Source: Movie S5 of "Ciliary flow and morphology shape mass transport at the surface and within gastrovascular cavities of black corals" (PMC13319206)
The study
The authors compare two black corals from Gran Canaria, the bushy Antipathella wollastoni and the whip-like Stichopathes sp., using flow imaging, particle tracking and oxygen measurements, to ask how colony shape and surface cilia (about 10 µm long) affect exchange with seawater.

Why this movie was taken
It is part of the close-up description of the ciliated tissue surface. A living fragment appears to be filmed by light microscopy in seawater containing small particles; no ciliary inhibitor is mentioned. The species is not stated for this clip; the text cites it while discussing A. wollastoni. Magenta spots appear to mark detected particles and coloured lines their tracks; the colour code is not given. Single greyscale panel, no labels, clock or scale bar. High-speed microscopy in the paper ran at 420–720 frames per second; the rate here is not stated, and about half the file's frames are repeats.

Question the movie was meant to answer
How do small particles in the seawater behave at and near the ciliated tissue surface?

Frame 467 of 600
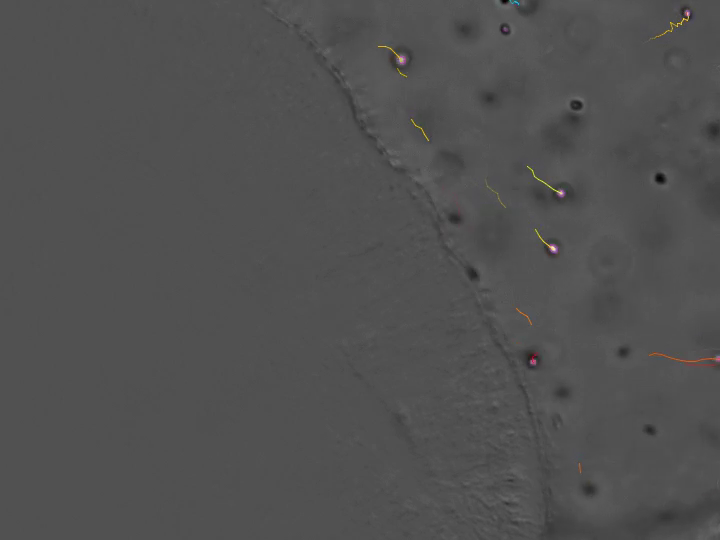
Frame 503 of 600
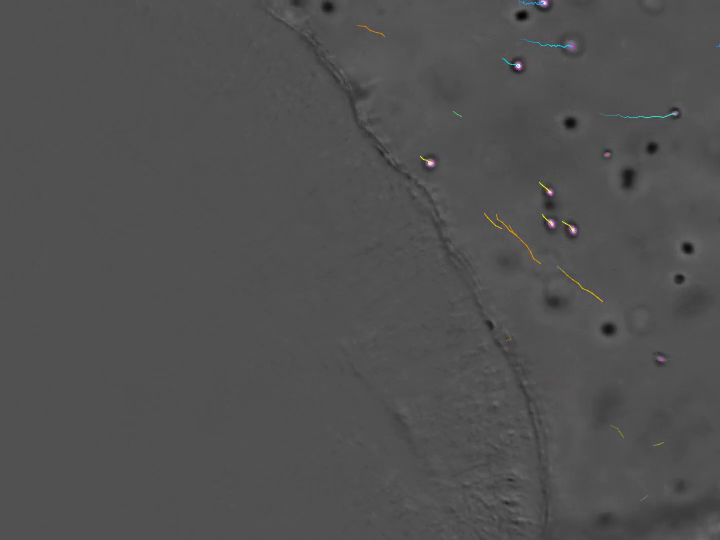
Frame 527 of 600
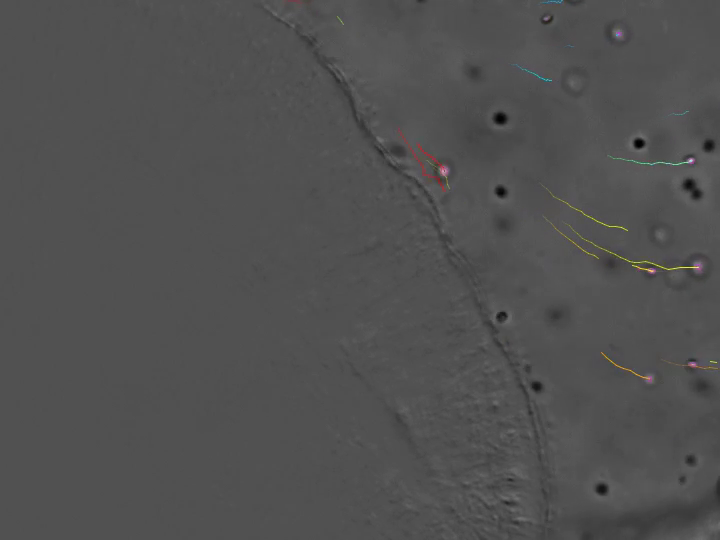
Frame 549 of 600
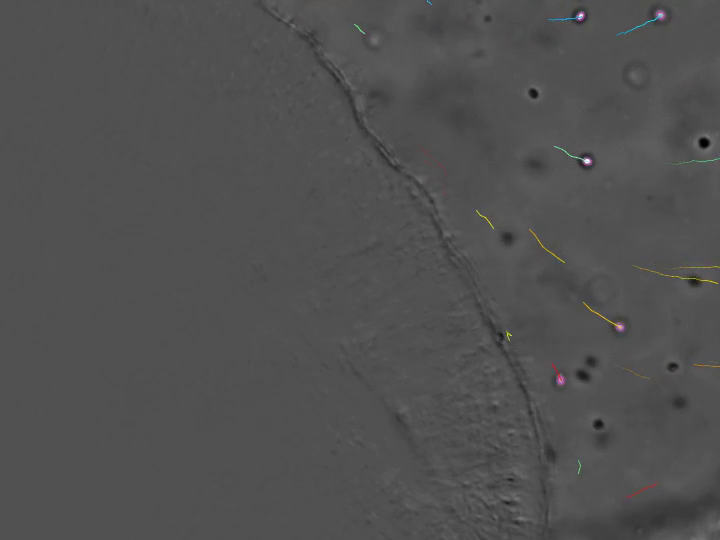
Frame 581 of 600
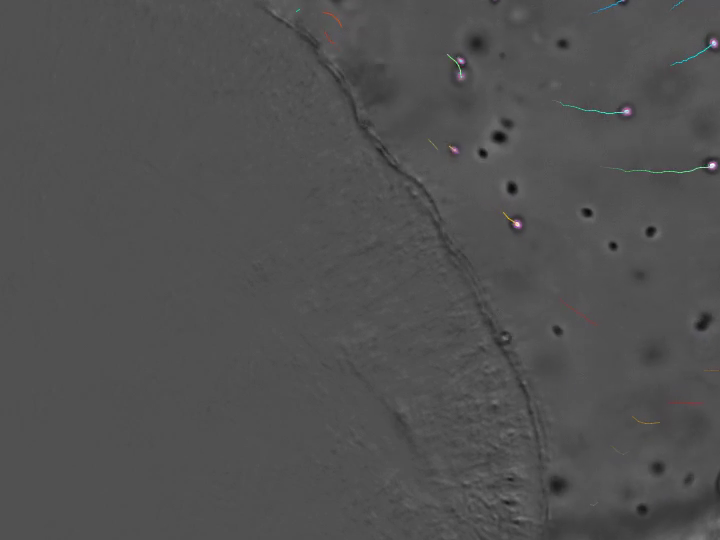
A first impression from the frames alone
Possible small circulation inside the ciliary layer: upstream at the base, downstream in the outer part. The frame-by-frame notes followed one sharp particle that entered the ciliary band, settled inward and crept upstream against the visible stream. It then stepped outward in a move about ten times its creeping pace, drifted downstream and settled on the edge again. The sheets show a dark body at this edge position through 479, 496, 513, 530, 547, 564 and 581 while neighbours stream past. A time-averaged backward flow among the cilia would lengthen particle contact and mix the layer next to the cells, which a one-way ciliary current would not. Recovery strokes near the bases could produce it, but that is inference from one probable particle. Mucus tethering or overlap in depth could mimic it.

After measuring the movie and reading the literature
Three particles crept backward among coral cilia
At one spot on a living black coral surface, three of the four particles seen lodged among the beating hairs crept slowly against the visible current and two were then kicked out downstream, but the average motion in the layer was not backward, so a steady backward flow is not shown.

Black corals drive water along their skin with cilia about 10 µm long. The first reader saw one particle creep against the stream inside the ciliary band, step out, drift back and settle, and suggested a small circulation inside the layer.

The test that this suggestion most needs came out against it. Averaged over tracked dark bodies, motion is downstream at every height along the edge, slowing from about 7 px per frame outside to 2-3 near the cells. At the site itself the innermost bands give means of about +2 with intervals that include zero, and near zero when weighted by time. A steady backward flow is therefore not shown. The test leaves out bright particles and mixes depths, so a weak local one is not excluded.

The path itself is real. The particle is followed without a break 43 px upstream during frames 482-517 at about 1 px per frame, then leaves outward at 523-524, travels downstream at about 6 px per frame and settles near where it began. It fades briefly at 516-518, so identity across the turn is very likely rather than certain. It did not stay in one place from 479 to 581, as the sheets suggested.

How common is it? I counted 8 episodes of particles lodged in the layer: 3 moved upstream, 2 were held, 3 moved slowly downstream. At this stretch of edge 3 of 4 bodies moved upstream; elsewhere none of 3 did. Two of the 3, including one under the authors' own marker at frames 1-28, were then thrown outward and downstream. The third moved only 9-13 px and faded.

The cause is untested. The paper's added tracers for surface flow were microalgae, detected at 5 µm. If used here, a body of that size among 10 µm cilia is pushed by cilia directly and marks fluid flow poorly. Contact with cilia, a local fluid motion, a mucus tether and movement in depth all remain open; contrast changes show that depth does change. The metachronal pattern gave no clear direction. Other movies could not test it: Movie S2 shows only downstream streaks but hides the layer, and the rest do not let a particle be followed there.

The paper says that particles traverse the cilia layer and that the mechanism needs more study; its velocity map stops outside the tissue. Airway models already contain recovery-stroke counter flow and strong mixing among cilia, and reversed transport under some waves. What is left as new is direct sight of three particles moving upstream in one clip of one fragment: a small new case of a known kind.

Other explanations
Shares with the 55% above add to 100%.
1. Mucus or adhesive tether, 22%. For: 30-frame hold, irregular slipping, a second held particle at 182-192. Against: 43-px upstream path and a second particle with the same direction and exit. Not testable here.
2. Out-of-plane path on the curved tissue, 12%. For: contrast changes; particle 1-24 is bright while the reported one is dark as it creeps, so probably different focal sides. Against: both keep to the edge line and go the same way. Needs depth-resolved imaging.
3. Two particles making the reported loop, 6%. For: fade at 516-518. Against: the body reappears within a few px; the upstream leg alone is one track.
4. Carried by the metachronal wave, 5%. Against: no consistent wave direction (up/down power 0.8-1.5; 0.80 and 0.87, slightly downstream, at the site); the clearest upstream peak, elsewhere, is about 3.8 px/frame, faster than the creep. Particle signal contaminates this test.
Stage drift, splice or repeated frames: excluded as the cause.

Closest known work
Nearest opened: PMC5845650 (passages), airway simulation. Same: recovery strokes drive a counter flow, and mixing is strongest inside the layer of cilia. Differs: a model with mucus, no lodged particle.
PMC12779159 (passages), 3D model. Same: bottom particles barely move; some antiplectic waves reverse flow. Differs: model of cilia clusters.
PMC13111671 (passages): bead tracks on cnidarians including antipatharians; turns and direction changes at organism scale, not inside the layer.
PMC13319206 (source; passages): the same movie, reports traversing only.
PMC7200650 and PMC5510807: search openings only; coral boundary-layer vortices and beads over nasal cilia.
What is left as new: direct sight of 3 individual particles moving upstream among coral cilia, 2 with release downstream. No such report came up in 7 literature searches (38 are 8 queries in all, the last two on non-coral cilia); older and closed papers were out of reach.

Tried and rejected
Repeated or spliced frames. Unfiltered blob tracks: many short upstream tracks at arc 150-240 with contrast 7-10 look like cilia, so contrast above 14 was used. My first pooled profile treated track fragments as particles; I re-ran it with nearby fragments merged, and the sign did not change. Metachronal wave riding: no consistent direction. Movie S2: downstream only, layer unresolved. A depth-resolved, mucus-cleared or cilia-arrested comparison cannot be run on these files. No physical speeds: no scale bar or frame rate for this clip.

